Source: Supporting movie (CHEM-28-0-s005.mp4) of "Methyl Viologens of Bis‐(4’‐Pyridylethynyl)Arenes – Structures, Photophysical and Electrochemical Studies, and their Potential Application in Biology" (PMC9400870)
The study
The authors make a series of rod-like dicationic dyes, measure their optical and electrochemical properties and their interaction with DNA and RNA, and test some of them on cultured human cells, in the dark and with visible light.

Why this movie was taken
It follows live cells carrying one dye, 3M (anthracene core, fluorescent), during laser exposure. The cells are A549, a human lung adenocarcinoma line, treated with 10 µM 3M. The opening card gives a Leica TCS SP2 AOBS microscope, 457 nm excitation at maximum laser power (50 mW); the text gives 3 min of exposure of several cells. The text says 3M fluorescence (for confocal imaging, collected at 500–600 nm) and bright field were monitored together; no other marker is mentioned. The panel layout, display colours, frame interval and scale are not stated. Text cards open and close the file.

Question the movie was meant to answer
Does anything change in the shape of the cells or in the 3M signal during 457 nm exposure, and if so, when and in which cells?

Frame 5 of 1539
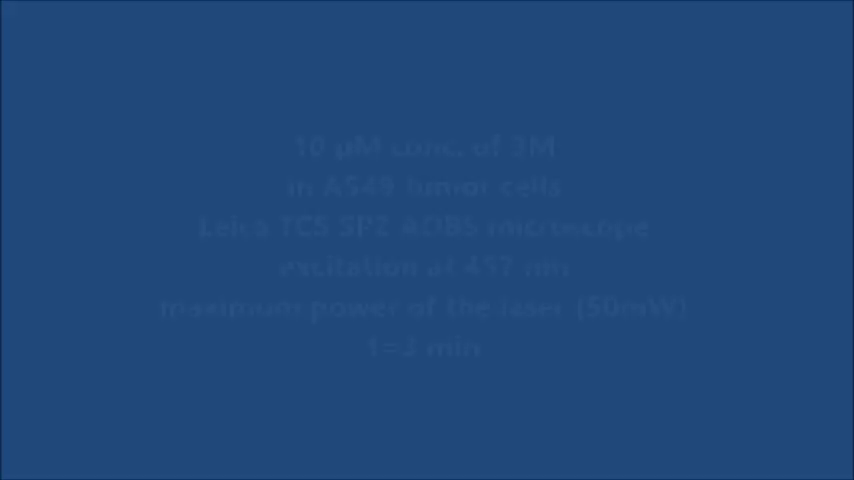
The system is a culture of A549 lung adenocarcinoma cells loaded with 3M, a rod-like dye with two positive charges and a fluorescent anthracene core. A549 cells are epithelial and normally lie flat, held by integrin adhesions and an actin cortex, while ion pumps and an intact plasma membrane keep their volume steady. Where 3M sits inside them is not yet known. In other work, lipophilic cations often collect in mitochondria, drawn by the membrane potential, or in endosomes and lysosomes after uptake, and dyes of this kind can also bind DNA and RNA.

The experiment probes what happens when 457 nm light excites the dye. Excited 3M could simply bleach, or it could pass energy or electrons to oxygen and nearby molecules, and the resulting oxidative damage would probably breach membranes. Bright field would then show rounding, swelling or blebbing, and 3M fluorescence would show the dye fading or moving to new binding sites. Intense blue light can also harm cells by itself, so an effect here would not by itself prove the dye responsible.

No cells are visible yet: the faint opening card gives only the conditions, 10 µM 3M, 50 mW and t=3 min, so their starting health and dye distribution remain to be seen.

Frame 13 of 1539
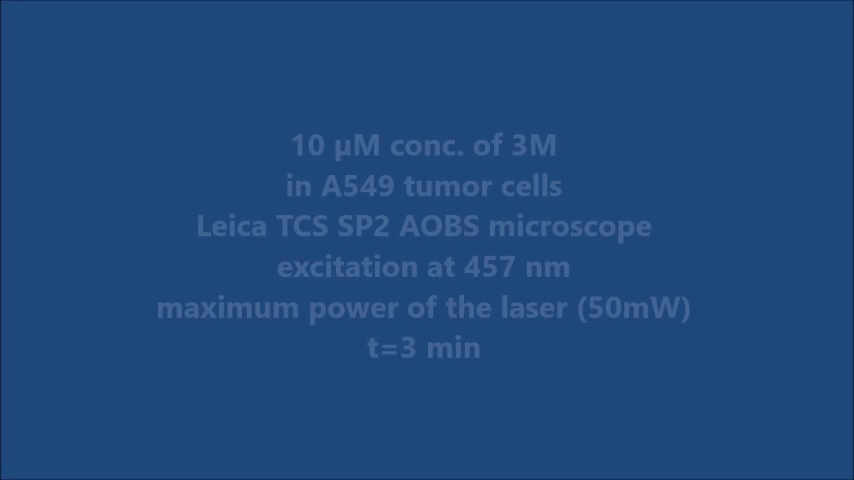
The A549 cells have still not come into view, so this interval says nothing about their shape, their membranes or where 3M sits inside them. Only the opening card has become legible, confirming the conditions already noted: 10 µM 3M, 457 nm excitation at maximum laser power (50 mW) and t=3 min, which matches the exposure given in the text.

The card lists only dye-loaded cells, with no dye-free cells under the same light. The first cell images will therefore have to serve as the baseline, and any neighbours lying outside the scanned area, if shown, would be the closest internal comparison. Three minutes is short for a death programme that depends on new gene expression, so any change within it would more probably reflect direct damage to membranes, ion balance or the cytoskeleton.

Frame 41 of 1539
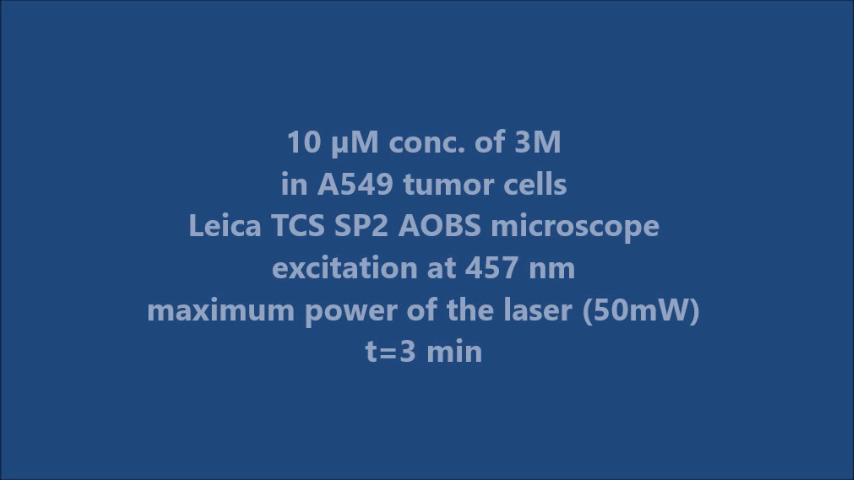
The A549 cells are still hidden behind the opening card, which has only brightened with the same wording, so nothing has been learned yet about their shape or about where 3M sits. These frames are title time and should not be counted as part of the 3 min of light exposure.

The first cell images will need careful reading, because a scan at full laser power excites 3M as it records it. If the dye does sensitise damage, injury could begin with the first scans, so even the earliest image may not be a truly unexposed baseline. Flat, spread cells with smooth margins and 3M confined to discrete compartments would suggest membranes still intact at the start; cells already rounded or blebbed would instead point to harm from dye loading or handling, or from light delivered before recording.

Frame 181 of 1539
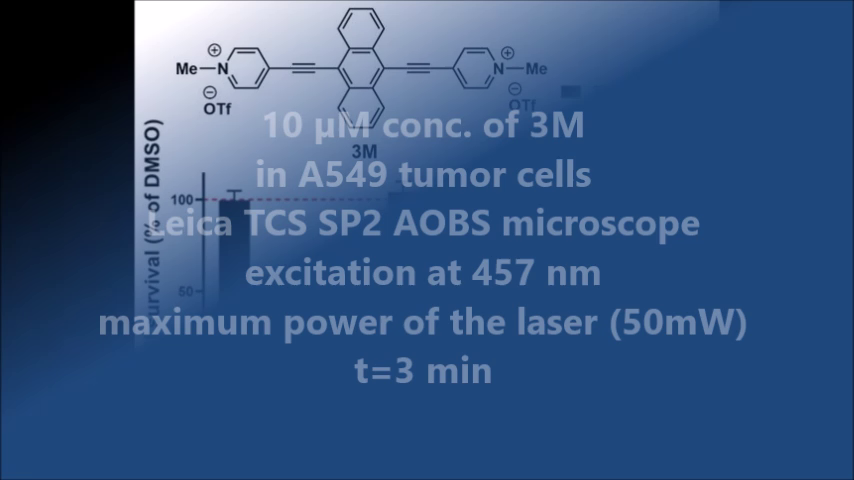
The A549 cells are still not shown, but the dye acting on them now is: as the card dissolves, a drawing of 3M appears, with an anthracene joined through two alkynes to two N-methylpyridinium ends, paired with triflate. That conjugated system probably accounts for absorption of blue light. The charges are permanent, so 3M cannot be trapped in lysosomes by picking up a proton, as weak bases are; if it is found there, endocytosis is the likelier route. Membrane potential could still pull it into the cytosol and mitochondria, and its flat aromatic core could suit nucleic acid binding.

A survival chart, scaled as a percentage of DMSO, is also emerging, with one bar at 100, probably the vehicle control. The remaining bars and the light conditions are not yet readable, so it does not yet show whether 3M is toxic. It is also a population readout, separate from the live response under the laser.

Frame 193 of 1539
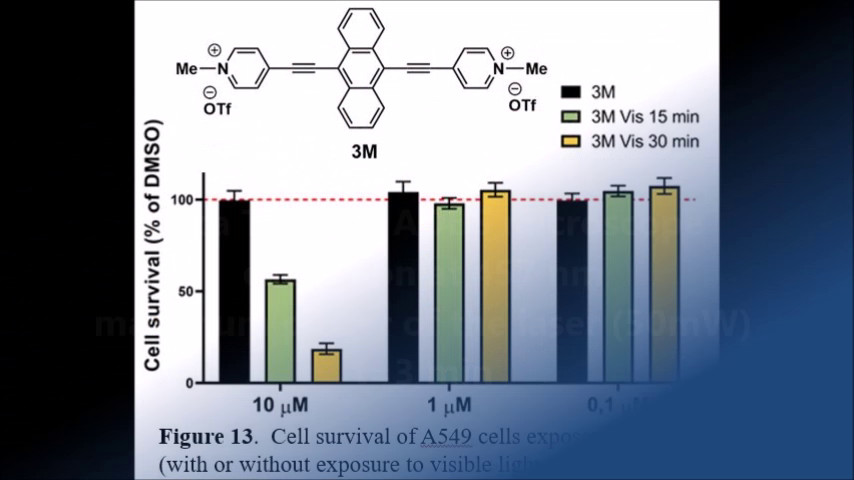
A549 cells tolerate 10 µM 3M in the dark but die, or stop growing, when visible light is added: the now readable chart puts survival near 100% unlit, about 57% after 15 min of light and about 18% after 30 min. The bar at 100 that I took for the vehicle is in fact 10 µM 3M without light.

At 1 and 0.1 µM the same light leaves survival near 100%, so light alone is an unlikely cause and the damage depends on the dye. Excited 3M probably generates reactive oxygen species or oxidises its neighbours directly; the steep step between 1 and 10 µM could mean that antioxidant and repair capacity is overwhelmed, or that uptake rises sharply.

This makes dye-driven photodamage plausible in the movie, but the chart does not control for the intense 457 nm laser or show how cells die. No live cells are visible yet.

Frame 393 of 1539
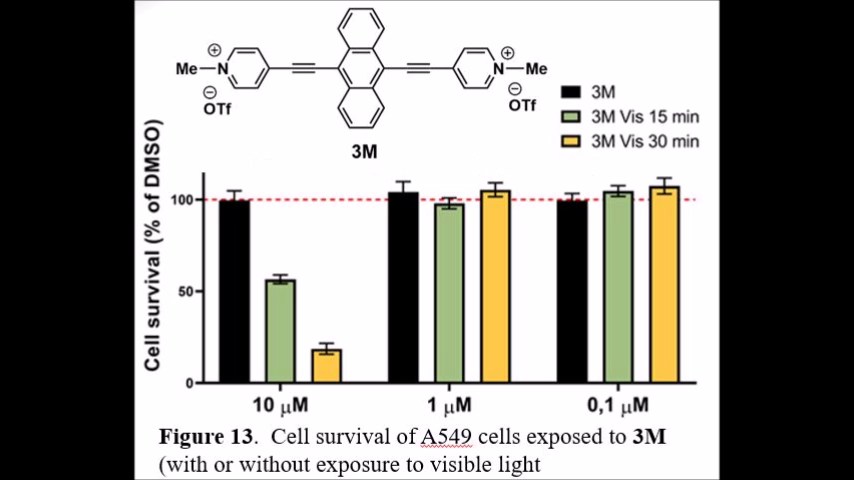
The survival values turn out to measure metabolism, because a caption shown briefly during this interval names the assay as MTT. Living cells reduce this tetrazolium to formazan, largely with NADH and NADPH through enzymes in the cytoplasm and mitochondria. My earlier reading, that lit cells die or stop growing, should therefore include a third option: surviving cells with damaged mitochondria or depleted reducing power.

3M is itself a viologen-type electron acceptor and could in principle divert electrons from MTT, but the near-100% dark value at 10 µM argues against strong interference by the unlit dye. The caption says "strong photoactivity at 10µL", presumably a slip for 10 µM. The second 15 min of light costs nearly as much signal as the first, as expected if photodamage accumulates with dose.

The A549 cells themselves are still not shown, so whether membranes fail, and how fast, remains open.

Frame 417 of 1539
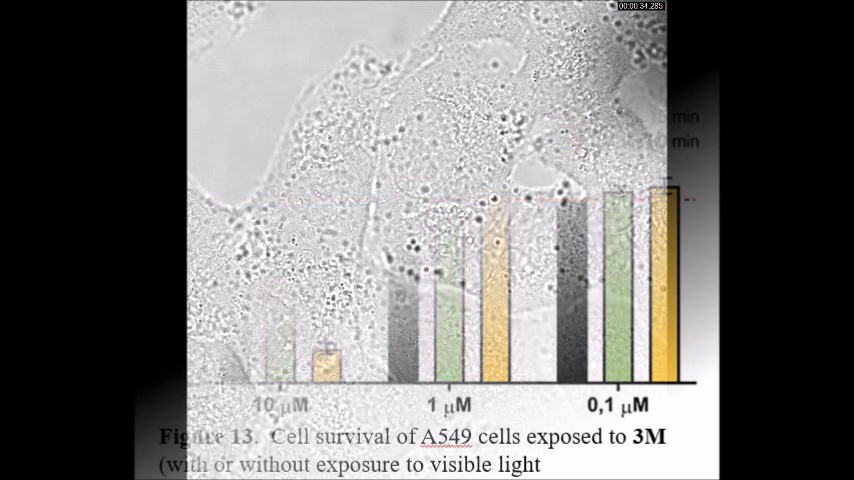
The A549 cells are visible at last, and they are still spread and attached: broad, flat sheets with mostly smooth margins, abutting along thin ridges and leaving cell-free gaps, with no obvious blebbing or wholesale rounding. Adhesions and cortex therefore seem to be holding, and there is no visible sign of gross membrane failure, although bright field cannot rule out small leaks.

Many dark, round granules lie in the cytoplasm, some clustered and others scattered. They are probably lipid droplets, lamellar bodies or endolysosomes, all known in this line; without a dye-free comparison, they cannot be attributed to 3M.

The recording's clock already reads about 34 s and was running while the chart dissolved, so the earliest images are partly hidden. If it starts with the laser, these cells have absorbed over half a minute of light, making this an early reference and not an unexposed baseline. No 3M fluorescence can be distinguished yet, so the dye's location remains open.

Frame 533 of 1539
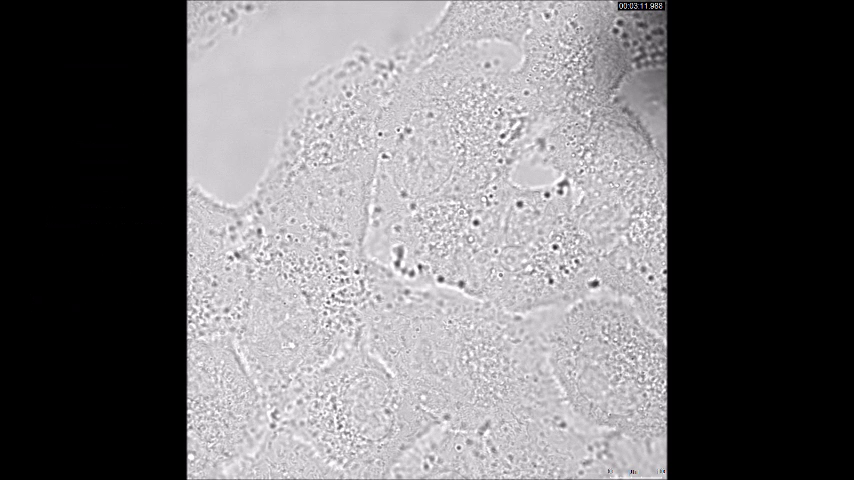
These A549 cells stay flat and attached through about three minutes of recording, and a caption now identifies them as untreated and unchanged on irradiation. That corrects my earlier assumption that they carried 3M: this is the dye-free light control I thought was missing, and their dark granules cannot be caused by the dye.

From 34 s to 3 min 12 s on the clock, the cell borders and the small cell-free gap hold their form, with no blebbing, swelling or retraction. Adhesions, cortex and volume control therefore appear to withstand the light. Inside, the dark granules keep shifting and regrouping, especially beside the cell borders, while the cells stay put. This is probably motor-driven transport mixed with thermal jostling, so it suggests a fluid, active cytoplasm without proving it.

If the laser settings match, rapid shape change in treated cells would point to 3M. Subtler or delayed light damage would not show here.

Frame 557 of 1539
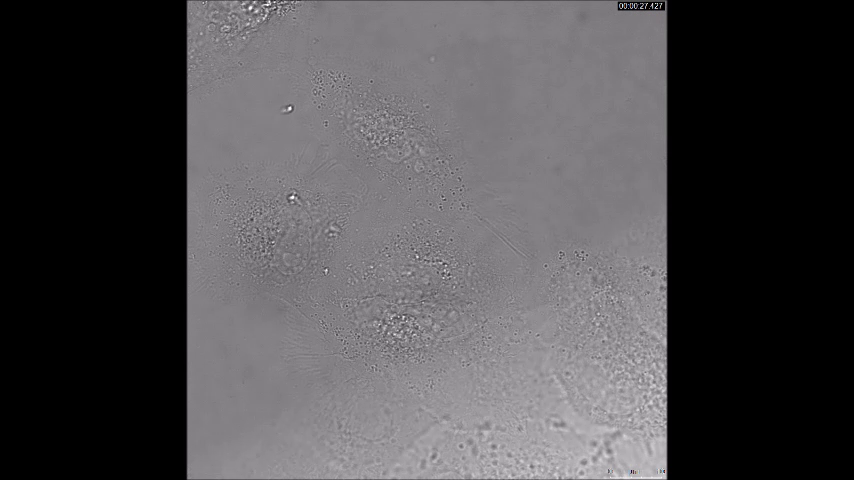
A new group of A549 cells is replacing the light control, so the apparent loss of the dense sheet is a cut between recordings and not retraction or death. The control cells kept their borders until the change, at about 3 min 25 s on their clock.

The new cells are sparser and very thinly spread, with granules crowded around the nucleus and, in one cell, a nuclear outline with a probable nucleolus. Fine straight lines fan out at several margins; these could be actin bundles in a thin lamella, or retraction fibres left where an edge drew back, and only later movement can tell which. At about 27 s on the restarted clock, I see no blebbing or rounding, so adhesion seems intact.

They are probably the 3M-treated cells, but no caption says so yet and no fluorescence is distinguishable. Their lower density makes them an imperfect match to the control. They also look smaller partly because this field is wider, about 122 µm across against 92 µm by the scale bars. At equal laser power and scan rate, which the movie does not state, the control would have received about 1.8 times more light per area, so the change of zoom would not by itself favour injury here. The coarse granules still visible over part of the field belong to the fading control image.

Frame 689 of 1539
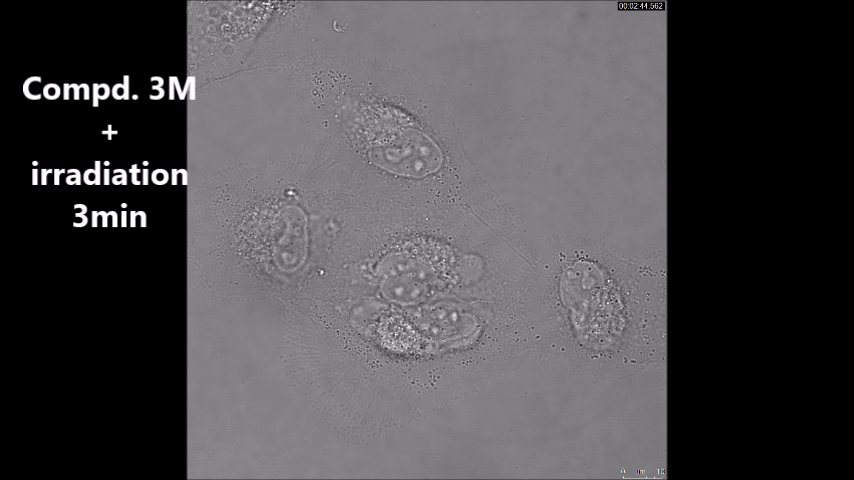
The 3M-loaded A549 cells, now confirmed by caption, are being injured under the light within minutes, unlike the dye-free cells. At about 55 s they still look flat. From roughly 1 min 15 s to 1 min 36 s nuclear envelopes and nucleoli stand out, first in the central and left-hand cells, and small round bodies multiply along the lower central cell's spread margin, probably tiny blebs. The touching central pair then thickens. Between about 1 min 43 s and 2 min 10 s a smooth, clear bleb about 6 µm wide swells from the upper cell's thick body over its thin lamella, and clear bulges form at the ends of the lower one. The right-hand cell follows roughly half a minute behind: by 2 min 17 s to 2 min 31 s a raised oval rim encloses its nucleus and granules. The upper cell domes in the same way; neither shows a large bleb.

Excited 3M probably oxidises membranes and cytoskeletal links, so water enters and membrane lifts off the actin cortex. The sharper nuclei suggest altered water content or chromatin packing; outlying granules stay in focus, so focus drift is not the main cause. Those granules and the fine peripheral lines largely keep their places, so the cell bodies thicken while the thin lamella stays attached, which argues against retraction. This is too fast for a programme needing new gene expression. Without 3M fluorescence or a leakage marker, the dye's site and membrane rupture remain unproven.

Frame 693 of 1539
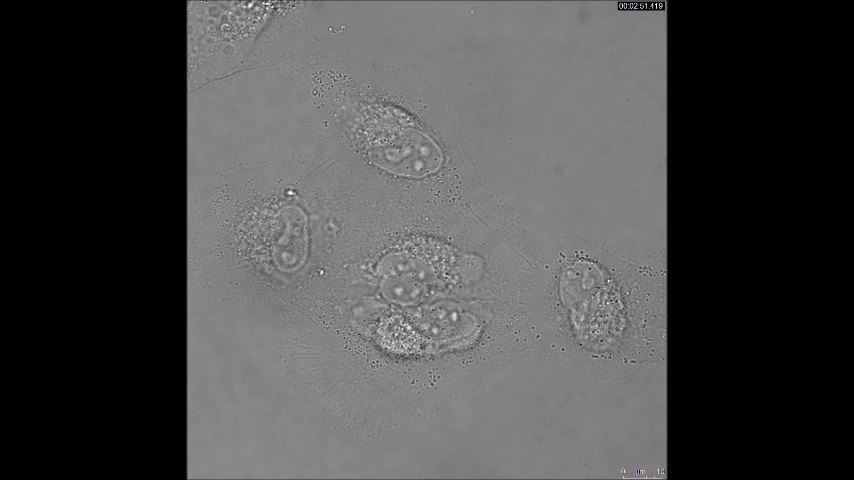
The 3M-loaded A549 cells hold their injured state, with no clear new step in the roughly 7 s from 2 min 45 s to 2 min 51 s. The smooth bleb on the upper cell of the central pair keeps its rounded outline and remains free of granules, as expected if fluid fills membrane that has lifted off the actin cortex while organelles stay behind. It neither bursts nor draws back. In other cells, blebs that recover usually take tens of seconds or longer to retract as actin and myosin reassemble beneath them, so this interval is too short to tell whether repair has failed.

Nuclear outlines and nucleoli remain sharp, and the granules at the cell edges largely keep their places, so the thin lamella still appears attached. The upper and right-hand cells still show no large blebs, so the difference between cells persists, perhaps reflecting unequal dye uptake, light dose or antioxidant capacity.

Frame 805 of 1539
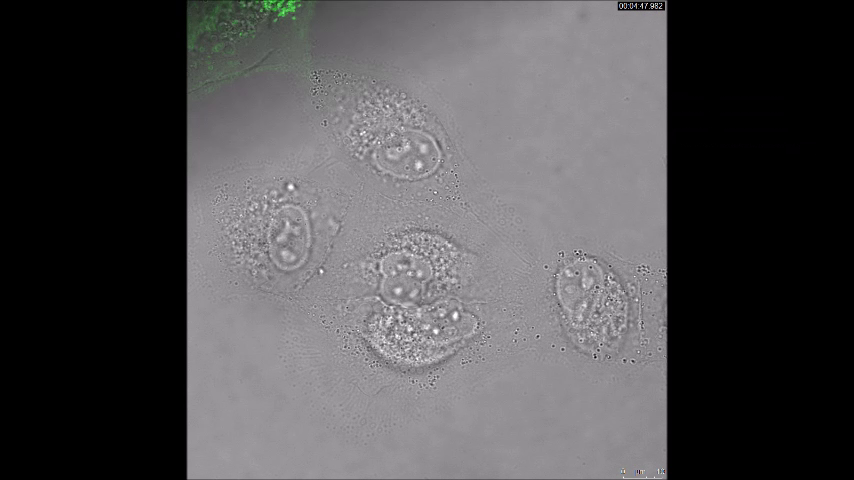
The 3M-loaded A549 cells move from local blebbing to more general swelling between 2 min 51 s and 4 min 48 s. In the upper, left and lower central cells, packed cytoplasm loosens and granules separate into rounder bodies. Failing ion control probably lets in water that dilates the cytosol and organelles. The right-hand cell, already domed, stays inside its oval rim without forming a large bleb. From about 3 min 40 s a thin, straight line sharpens beyond it, and another appears between the left cell and the central pair. These lines are probably cell borders becoming visible as thin edges lift. The small round bodies on the lower central cell's spread margin become rings up to about 2 µm wide, probably growing blebs.

The central pair's earlier bleb loses its sharp outline, through flattening, spreading or focus change, so I cannot call it repair. Nuclei remain intact without fragmenting, which fits swelling injury better than late apoptosis.

3M fluorescence appears at last as a second view wipes in, apparently over the same corner cell: bright cytoplasmic clumps and granules, suggesting dye in organelles. This arrival is an edit, not a rise in signal, and the view's exposure time is unknown.

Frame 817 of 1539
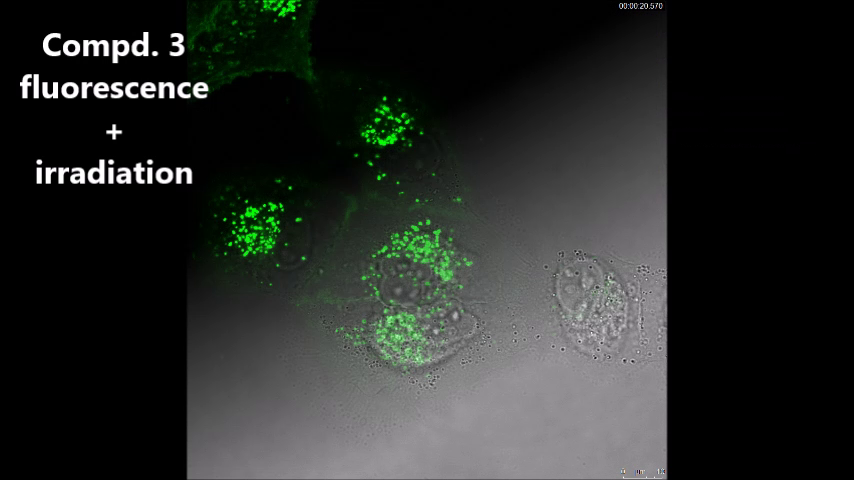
3M is held mainly in discrete, round compartments beside the nucleus in these A549 cells, probably late endosomes or lysosomes reached by endocytosis. The clock has restarted at about 20 s, so this is the same field early in irradiation, before the swelling, and the apparent brightening is only the wipe between views. Separate spots, not threads or a network, argue against mitochondria as the main store, although mitochondria already fragmented by light could look similar. The nuclei stay almost dark, so 3M has little visible access to DNA or nucleolar RNA, unless bound dye is quenched.

The spots fall within the granule-rich zone of the upper, left and central cells, while dark granules at the upper cell's outer tip lack signal and are probably a different type, such as lipid droplets. Faint signal along some cell edges suggests a smaller pool at or near the plasma membrane, which could help explain the later blebbing. If light ruptures the vesicles, dye should spread into the cytosol and nucleus. The right-hand cell is not yet uncovered, so its uptake cannot be compared.

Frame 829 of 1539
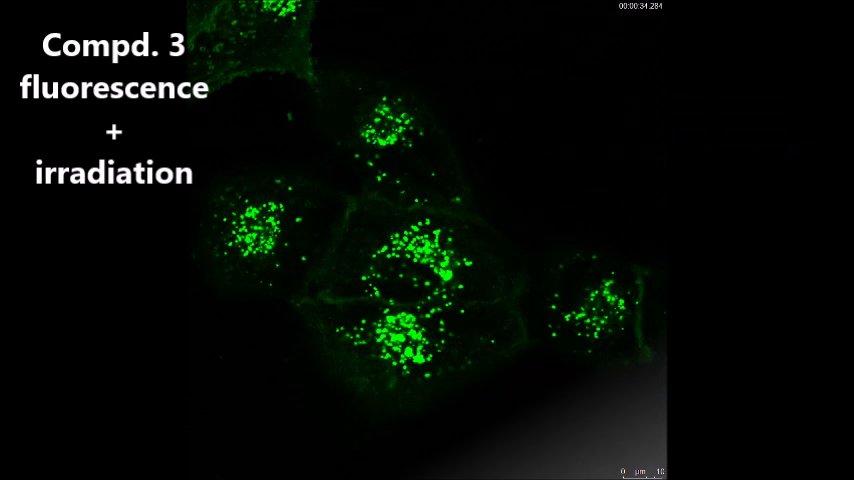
The right-hand A549 cell also holds 3M in separate spots beside a dark nucleus, but its cluster is sparser than those of the central pair, the first cells to bulge. Lower uptake could help explain why its doming came roughly half a minute later, although one optical section makes dose hard to compare, and the upper cell formed no early bleb despite a compact, bright cluster.

In the uncovered cells, the spots stay sharp and largely in place to 34 s on the clock, with no spread into cytosol or nuclei, so most dye compartments still appear intact. The few spots over the upper central nucleus probably lie above or below it. Faint lines now trace the pair's shared border and, more strongly, the right-hand cell's border away from the pair, strengthening the case for a small plasma-membrane pool, though folded or overlapping membrane would also look brighter.

My claim that dark granules lack 3M is now tentative, because the fading bright-field view probably came from the late, swollen stage.

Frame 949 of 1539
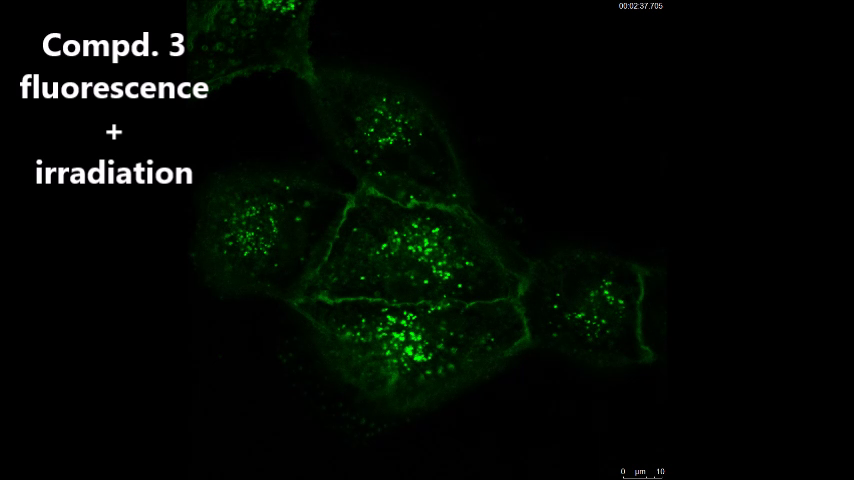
The A549 cells lose 3M signal from their vesicles while it builds at the cell borders, so bleaching alone cannot explain the change. The spots are already dimming when the view clears at about 41 s, and by 2 min 38 s they have lost about 60% of their signal in most cells and nearly half in the lower central cell, which keeps the brightest cluster. Borders around the central pair start to gain at about 1 min 10 s and end about 1.8 to 2.8 times brighter. Half of that gain comes by about 1 min 45 s, as nuclei sharpened and bulging began in bright field. Free margins of the upper and lower central cells also nearly double, so the gain is not confined to contacts. The right-hand cell's far border is bright from the start and gains only about a quarter.

Light-damaged vesicles probably leak dye, some of which binds the plasma membrane, while the rest bleaches. The signal also rises in a band about 4 µm wide around the pair's contacts, so broad contacts narrowing into steep ones are unlikely to be the whole cause. Faint dots and small rings of dye appear at the lower central cell's spread margin, matching the small blebs seen in bright field. A faint haze grows in the cytoplasm and, weakly, over the nuclei, but no spot visibly bursts and no nucleus fills strongly. Gradual leakage therefore fits better than sudden rupture.

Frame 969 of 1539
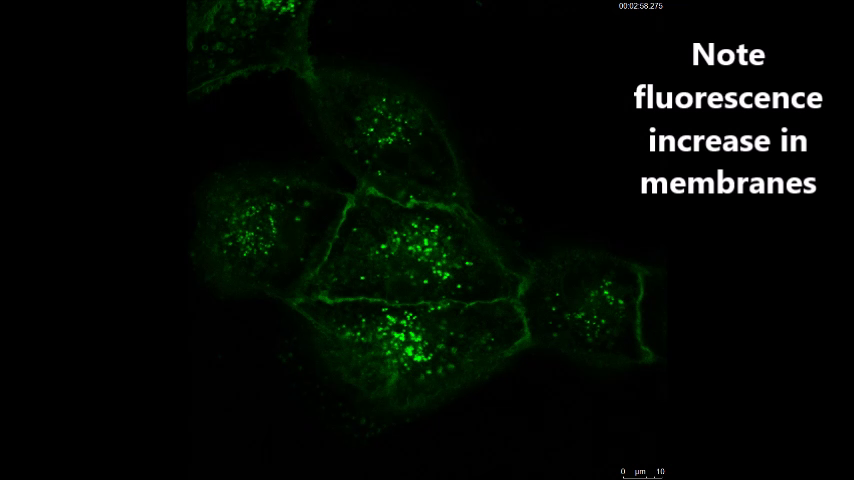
The A549 cells hold the redistributed 3M pattern from 2 min 38 s to 2 min 58 s, with no clear new step: borders around the central pair and along the right-hand cell's far side stay bright, vesicle spots persist beside faint nuclei, though they fade by a further tenth or so, and the haze changes little. Most of the border gain around the pair therefore came earlier, and transfer to the membrane has slowed or is now roughly balanced by bleaching.

A caption now describes the change as a fluorescence increase in membranes, which supports the reading that border signal rises but does not settle how. Besides dye leaking from vesicles, 3M already in the membrane could shine more brightly as oxidation changes its surroundings.

The corner cell's ring-like bodies were already there at 41 s, so they are vesicles with dye in their limiting membranes that predate the visible injury, and its bright margin has hardly changed. The borders remain continuous, so there is no visible sign here of gross membrane rupture, although small leaks would not show.

